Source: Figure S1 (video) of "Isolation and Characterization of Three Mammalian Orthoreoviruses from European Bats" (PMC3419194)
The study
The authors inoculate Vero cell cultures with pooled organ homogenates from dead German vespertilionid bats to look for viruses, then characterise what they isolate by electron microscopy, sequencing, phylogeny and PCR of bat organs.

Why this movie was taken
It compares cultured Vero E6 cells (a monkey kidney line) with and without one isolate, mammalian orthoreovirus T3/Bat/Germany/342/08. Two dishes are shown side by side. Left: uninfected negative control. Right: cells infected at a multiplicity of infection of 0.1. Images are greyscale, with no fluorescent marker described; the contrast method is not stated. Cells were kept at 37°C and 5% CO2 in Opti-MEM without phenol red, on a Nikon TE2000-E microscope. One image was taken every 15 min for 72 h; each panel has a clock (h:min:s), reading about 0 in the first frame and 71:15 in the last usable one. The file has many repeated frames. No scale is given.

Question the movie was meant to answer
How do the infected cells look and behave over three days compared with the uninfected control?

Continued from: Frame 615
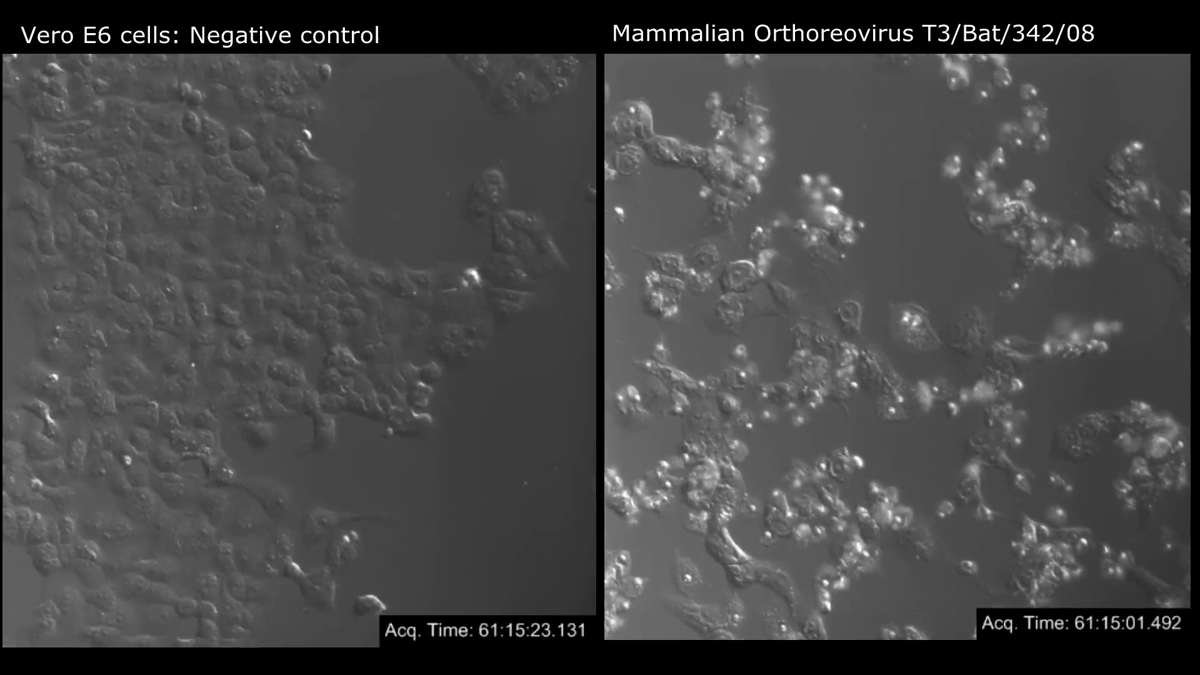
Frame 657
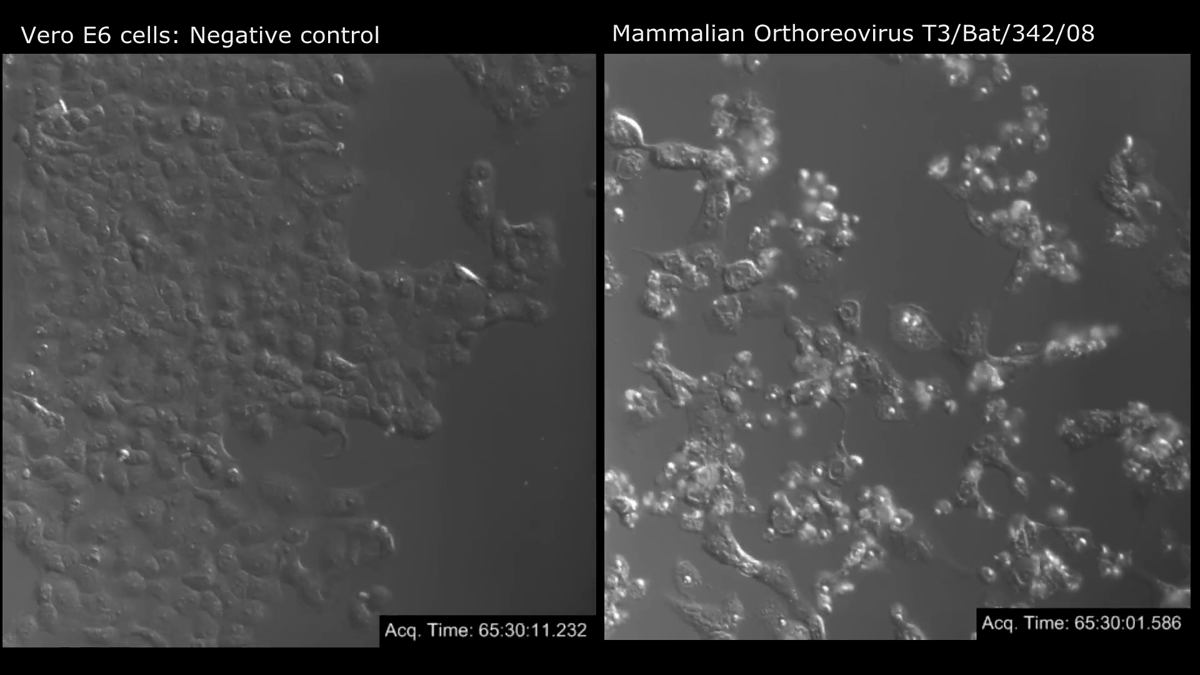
Living cells in the infected dish are still rearranging the remains around them, although no new wave of rounding appears. Beyond the main gap, a bright clump of damaged cells is drawn upward and compacted between about 62:00 and 65:30, ending beneath a branched, taut process that runs to a string of round bodies. That process stays stretched while the clump parts from the column below, so a surviving contractile cell is probably pulling it, though shrinkage of the clump itself could contribute. The faded strand beneath the central group can be followed again from about 62:00 and thickens from its lower end by 63:15, so the two groups are linked: either a hair-thin thread survived or a cell extended a new process. The upper-left ridge's downward arm persists, and the upper-right colony contracts further. The bright-centred cell remains attached.

The control gains connections that hold. Its outlying colony gathers into a thicker band continuous with the island's tip, and lower-margin cells flatten outward, narrowing the bay between island and lower patch.

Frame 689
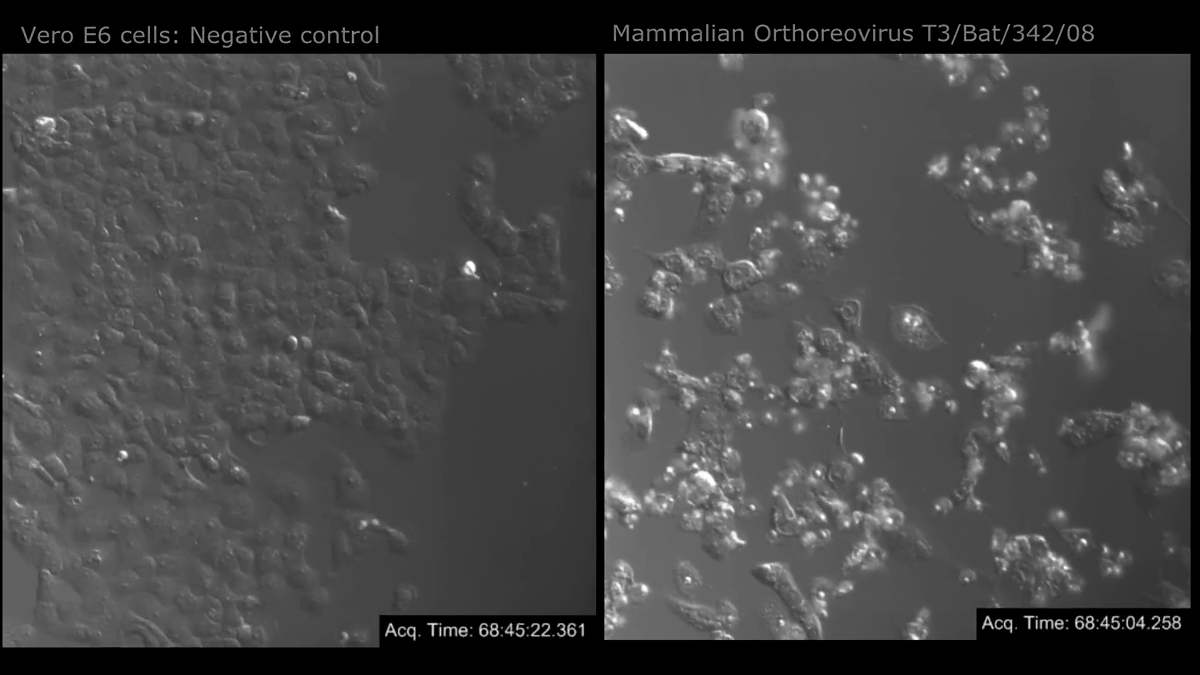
The infected culture is losing the contractile cells that still linked its remnants. The branched cell beyond the main gap, inferred earlier to be pulling its neighbours, is stretched between several attachments at 67:00. By 67:15 it has rounded on a single taut upward thread, and by 67:30 it is compact and free of that thread, which is gone by 68:15. Its right arm still holds the string of round bodies, which swings and lifts out of focus. Detachment under tension fits this abrupt collapse; late reovirus-induced death could have triggered it, but neither cause is measured. At the lower left, the raised cord parts by about 66:00 and its freed end shortens and blunts, probably by elastic recoil. The strand under the central group does not break: its thick lower part climbs along the thin upper thread, as an extending process would. The bright-centred cell still holds its skirt.

In the control, a bright spindle cell near the outlying band rounds by 68:00, and a bright pair appears within the intact sheet by 68:45, possibly daughter cells. Lower-margin cells keep flattening, with no spreading damage.

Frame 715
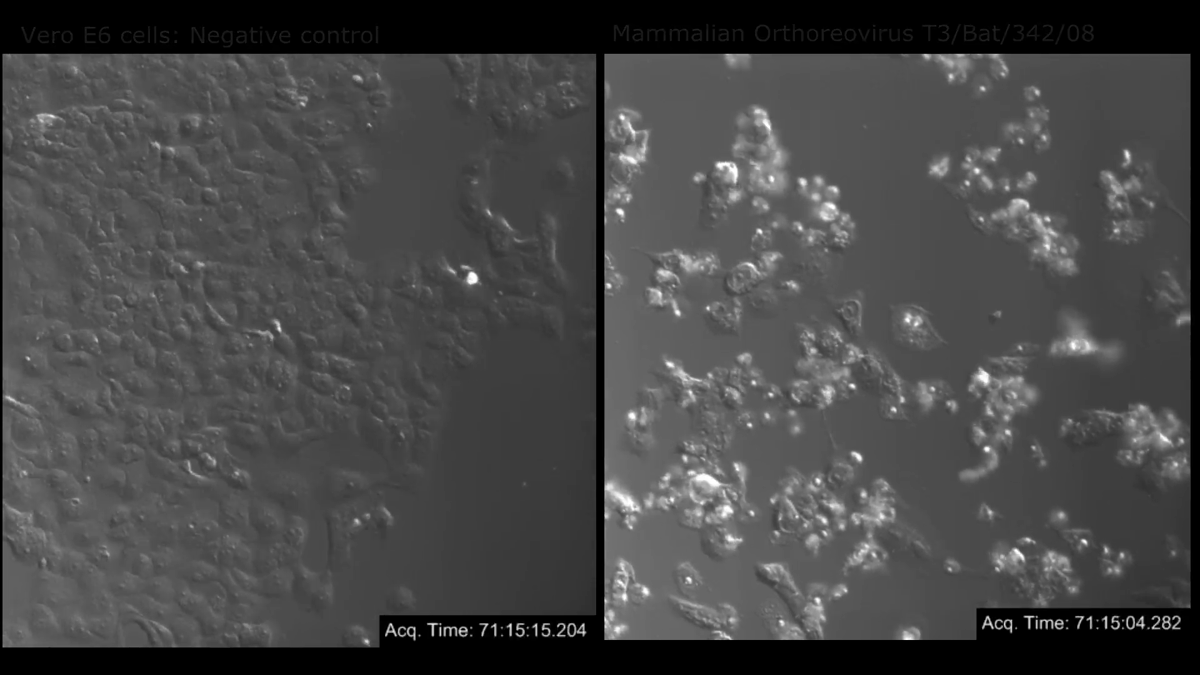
The infected culture is still coming apart at its last load-bearing links. The ridge joining the upper-left group to the left margin holds until 69:00 and has parted by 69:15. Its ends recoil into a compact marginal group and a bright-capped stump, so it was under tension; whether contraction, failing adhesion or death broke it is unclear. The column beyond the gap draws up its lower end into a blunt tail. The strand beneath the central group is thick along most of its length at 69:00, spans the gap by 69:15, then thins to a fine thread by 71:15, perhaps a surviving protrusion that is now being stretched. The bright-centred cell still holds its skirt.

In the control, the bright pair dims and settles into the sheet by about 70:00, and a second pair nearby, seen from 69:00, does the same, supporting division. The cell that rounded beside the outlying band remains bright after about three hours, making mitosis less likely there. Band cells thin into spindles and edge cells keep moving.

Bare substrate remains in the control, but its sheet persists, whereas the initially denser infected culture is mostly remnants: strong evidence for a virus-associated cytopathic effect, with the death pathway not identified.

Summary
Vero E6 cells sustain a sheet by crawling, adhering and dividing; reovirus infection turns that balance into loss of adhesion and fragmentation. At time zero both dishes hold mostly flat cells, with the infected one denser. Until about 18 h both populations reorganise into cohesive groups. Infected cells then run two processes together: they close a side opening by about 21 h and still divide (24:30 to 27:00), while rounded cells gather in foci, mostly after 24 h. After 31:30 rounding spreads into neighbours, and from 40 h into flat cells that had held out. Bright, rounded material in the infected field rises more than tenfold, fastest between about 30 and 40 h, but changes little in the control. This staged loss fits successive infection rounds from an MOI of 0.1, though neither virus spread nor death pathway was measured. By 57:45 remnants dominate, and surviving contractile cells pull on them while links thin or fail, mostly between about 59 and 70 h. Control cells instead fuse their island with the upper patch by 44:30, close a hole by 55:30 and roughly triple the area their sheet covers by 71:15.

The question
Infected cells first look and move much like controls, then round individually, become granular, retract and separate into clumps; no clear syncytia form. Many damaged cells remain attached for hours. Control cells keep forming a flat, expanding sheet, despite scattered rounding, some of it mitotic. The movie answers the question clearly for appearance and behaviour: 0 h shows the starting difference, 27 h focal damage, 47:30 widespread breakup, and 61:15 and 71:15 the contrasting outcomes. The timing resembles another type 3 reovirus in Vero cells, where damage first appeared at 24 to 36 h and was complete by 72 h at the two highest inocula (PMC13398311), although doses are not comparable. It only partly supports cause. One field per dish, unequal starting density and an undescribed control inoculum limit the comparison, and no marker identifies infected or dying cells. Apoptosis is plausible, but reovirus can also trigger necroptosis (PMC9179526). No replicate can be judged.

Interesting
1. Damaged cells stay anchored. The bright-centred cell changes within 15 min at about 37:15, then keeps a thin skirt to 71:15, so collapse of the interior may be uncoupled from detachment. Whether this slows virus release is a guess, since reovirus can leave some cells without lysis (PMC10807757). Persistence is clear; the cell's state is uncertain. Combine a viability dye, caspase reporter and focal-adhesion marker with viral antigen staining.

2. Living cells may help tear the sheet apart. Groups draw into ridges, a skirt tightens and parts at 50:30 to 51:00, and the branched cell collapses abruptly at 67:15. Tension is likely; its role in spreading damage is a guess. Compare myosin inhibition and traction-force imaging, checking virus yield separately.

3. Flat colonies survive unevenly. The larger colony at the right stays flat until about 51:15 and probably divides at 43:30 to 45:30, while neighbours rounded much earlier. Late infection, local density or lower receptor levels could explain this. The delay is clear, its cause unknown. Track a reporter reovirus, stain JAM-A and sialic acid, and vary density and MOI.

